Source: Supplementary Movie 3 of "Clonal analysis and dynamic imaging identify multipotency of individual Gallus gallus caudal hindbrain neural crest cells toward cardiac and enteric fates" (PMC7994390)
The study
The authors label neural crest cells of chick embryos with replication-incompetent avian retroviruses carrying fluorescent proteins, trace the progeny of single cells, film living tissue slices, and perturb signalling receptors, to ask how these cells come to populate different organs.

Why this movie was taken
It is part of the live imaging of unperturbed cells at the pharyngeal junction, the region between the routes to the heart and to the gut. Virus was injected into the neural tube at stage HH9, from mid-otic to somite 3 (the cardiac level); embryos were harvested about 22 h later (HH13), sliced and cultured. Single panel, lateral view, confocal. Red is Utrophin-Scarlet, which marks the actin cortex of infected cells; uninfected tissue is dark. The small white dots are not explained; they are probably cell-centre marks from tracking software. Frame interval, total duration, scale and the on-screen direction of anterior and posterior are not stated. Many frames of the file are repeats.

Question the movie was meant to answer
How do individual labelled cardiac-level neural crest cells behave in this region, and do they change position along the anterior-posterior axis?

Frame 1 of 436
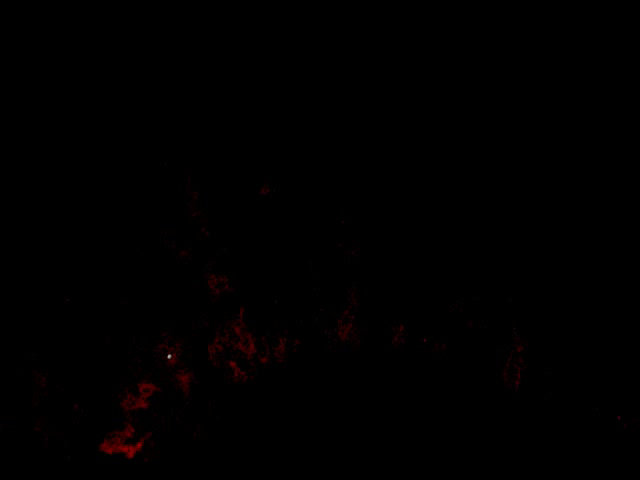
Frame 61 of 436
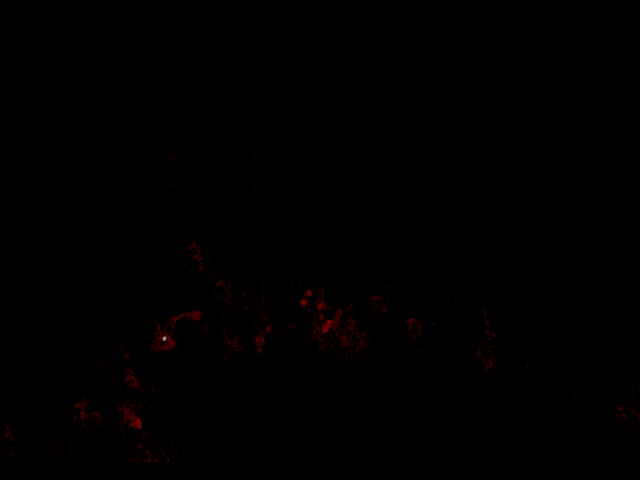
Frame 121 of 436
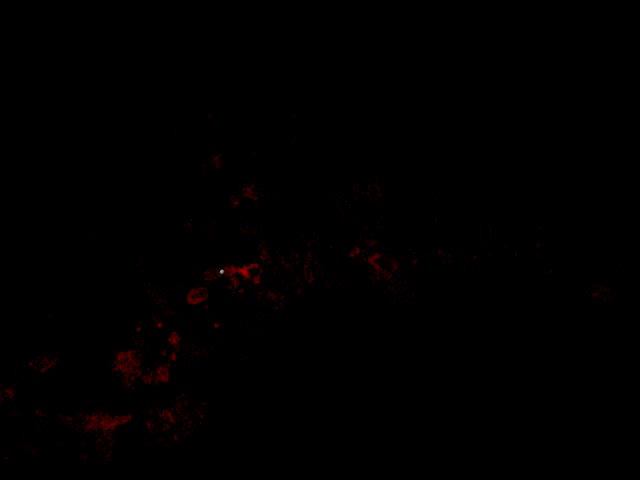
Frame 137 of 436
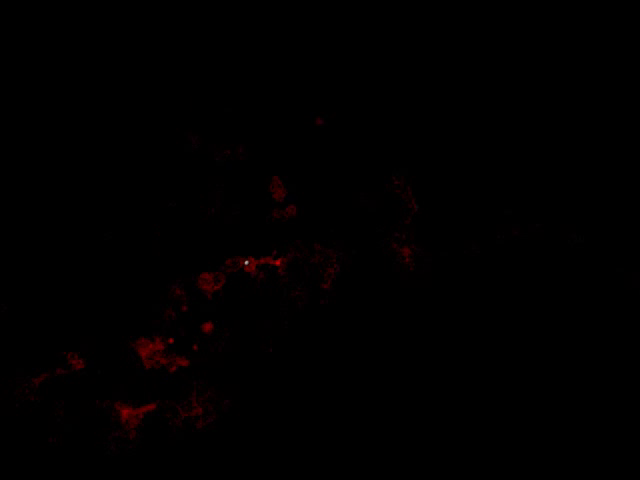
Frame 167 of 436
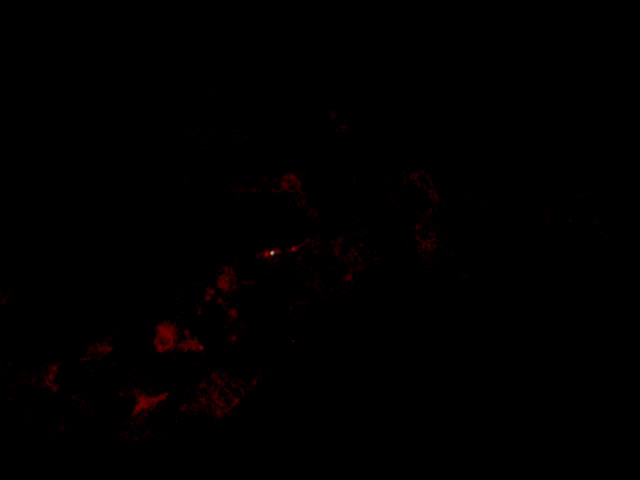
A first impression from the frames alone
One crest cell changes its rank among labelled neighbours while most of the field only drifts. Seen in frames: the mark starts close to the bright group at the lower arm of the arc. It ends much nearer the central cluster, a relative gain of several compact cell diameters, while the two reference groups keep a similar spacing. The gain comes in bouts (about 87-121, then 257-317) separated by passive carriage. Inference: this is individual movement along the stream and not tissue stretching, so cells at one axial level can probably re-sort at the junction. Limits: no axis is marked, the cell is faint at 189-212, part of the gain is the mark shifting within the cell, and one cell is a small sample.

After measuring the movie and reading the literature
One crest cell outpaces neighbours on drifting tissue
One labelled neural crest cell gained about one to one and a half cell widths on its labelled neighbours in the one stretch of the movie where its identity is secure, while most of its earlier apparent journey, which the paper also plots, was motion shared by every labelled cell in view.

Two tests this finding needs cannot be run: registration on unlabelled tissue, and depth. The movie shows only labelled cells in projection. What follows concerns one cell.

Cardiac-level neural crest cells reach a junction from which some go to the heart and some to the gut. Whether they hold their order there bears on how sister cells reach different organs. The first reader proposed that one tracked cell changes rank while the field merely drifts.

The shared motion is large. With the tracked cell masked, labelled tissue ahead of and behind it moves step for step (r=0.97), rightwards until about frame 212, then back. Over frames 2-212 the mark travels 170 px, 126 px of it shared. 

The two claimed bouts differ in quality. At about frames 84-107 the marked profile separates into a round cell that stays with the field and an elongated cell that keeps the mark. Transfer, overlap or an unrecorded division all fit, so that 18 px gain is unsafe. Frames 257-317 are sound: an isolated cell gains 37 px by its mark and 39 px by its outline. None of 12 other tracked patches matches it, and smooth stretch or rotation predicts -3 px; under a looser criterion one edge patch reached 28 px. The cell barely moves on screen while the rest slides back, so a separate tissue layer remains possible. 

Change of rank is slight. Over frames 212-317 the cell passes one of five tracked patches ahead of it, 55-100 px away in y, and neither of the two nearer ones. Other patches reverse order in 1 of 45 pairs, though the tracker may miss movers. Movement in bouts is not supported (p=0.35).

In the lateral replicate four tracked cells share most step-to-step motion yet end 32 to 139 px from their starts. Two of six pairs end in a different order, one of them a tie. That supports relative movement more than re-sorting.

The paper plots this cell in Fig. 4n with anterior left and says some cells migrate posteriorly. The plotted shape matches on-screen mark positions, and the methods mention no drift correction. Part of the published track is therefore shared motion, which could itself include collective migration.

Neighbour exchange is already known: chick cranial crest swaps neighbours about every 35 minutes (PMC4893160), and mouse enteric crest does not keep its order near the wavefront (PMC4101823). What is left is one cell at a new site. Registering the raw stack on brightfield tissue in three dimensions, and scoring all cells, would decide the rest.

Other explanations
1. Whole track is passive drift: rejected for frames 257-317 (0 of 12 patches match). It accounts for about 74% of x travel in frames 2-212. As full explanation 5%.
2. Tissue stretch or rotation: an affine fit predicts -3 px, residual +40 px. 5%; the fit uses only 12 patches.
3. Mark transfer or unrecorded division at about frames 84-107: may explain the 18 px of bout 1, not bout 2. About 45% for bout 1.
4. Mark wandering inside the cell: mark and centroid differ by up to about 17 px at t13-16, mostly by 5 px or less at t34-42, so it cannot explain bout 2.
5. Depth shear or parallax, the cell lying in another layer: the cell nearly holds its screen position while the field slides back, which is just what a separate layer would do. Dorsal labelled tissue moves with the field, against shear of the whole dorsal region; depth is not in the file. 20%.
6. Identity loss at frames 189-212: no jump. 10%.
7. Field reference itself is migrating crest: changes what 'drift' means, not the relative gain.

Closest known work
Nearest: PMC4893160 (opened): chick and zebrafish cranial crest intermix after group motion is subtracted; chick cells exchange neighbours about every 35 min and 77% (71/92) change quartile. Same: individual repositioning judged against group motion. Differs: cranial streams, many cells. 
PMC4101823 (opened): mouse enteric crest does not keep spatial order within 1 mm of the colon wavefront. Differs: species, stage, inside gut; it cites older cranial work saying order is largely retained.
PMC7994390 (source, opened): same cell and track without relative analysis.
PMC5159958, PMC3729970, PMC9214262: search openings only, not opened.
Left as new: one cell at the chick pharyngeal junction, and the observation that its published track contains much shared motion.

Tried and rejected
Discrete bouts by shuffling steps: not significant (weak, 49 steps). General re-sorting among other patches: 1 of 45 and 1 of 66 pairs reversed, so not supported, though the tracker favours patches that follow the field and lost 7 to 9 of 19 seeds, so it may miss movers. Right-hand field of Movie 4 as drift reference: rejected, median match 0.55 with moving dark bands. Nearest-neighbour linking of Movie 4 marks merged red and yellow; replaced by colour linking. Thresholded centroid before t28: unreliable where the cell merges with its process or the round neighbour. A search for drift-versus-tissue-motion papers gave nothing relevant.

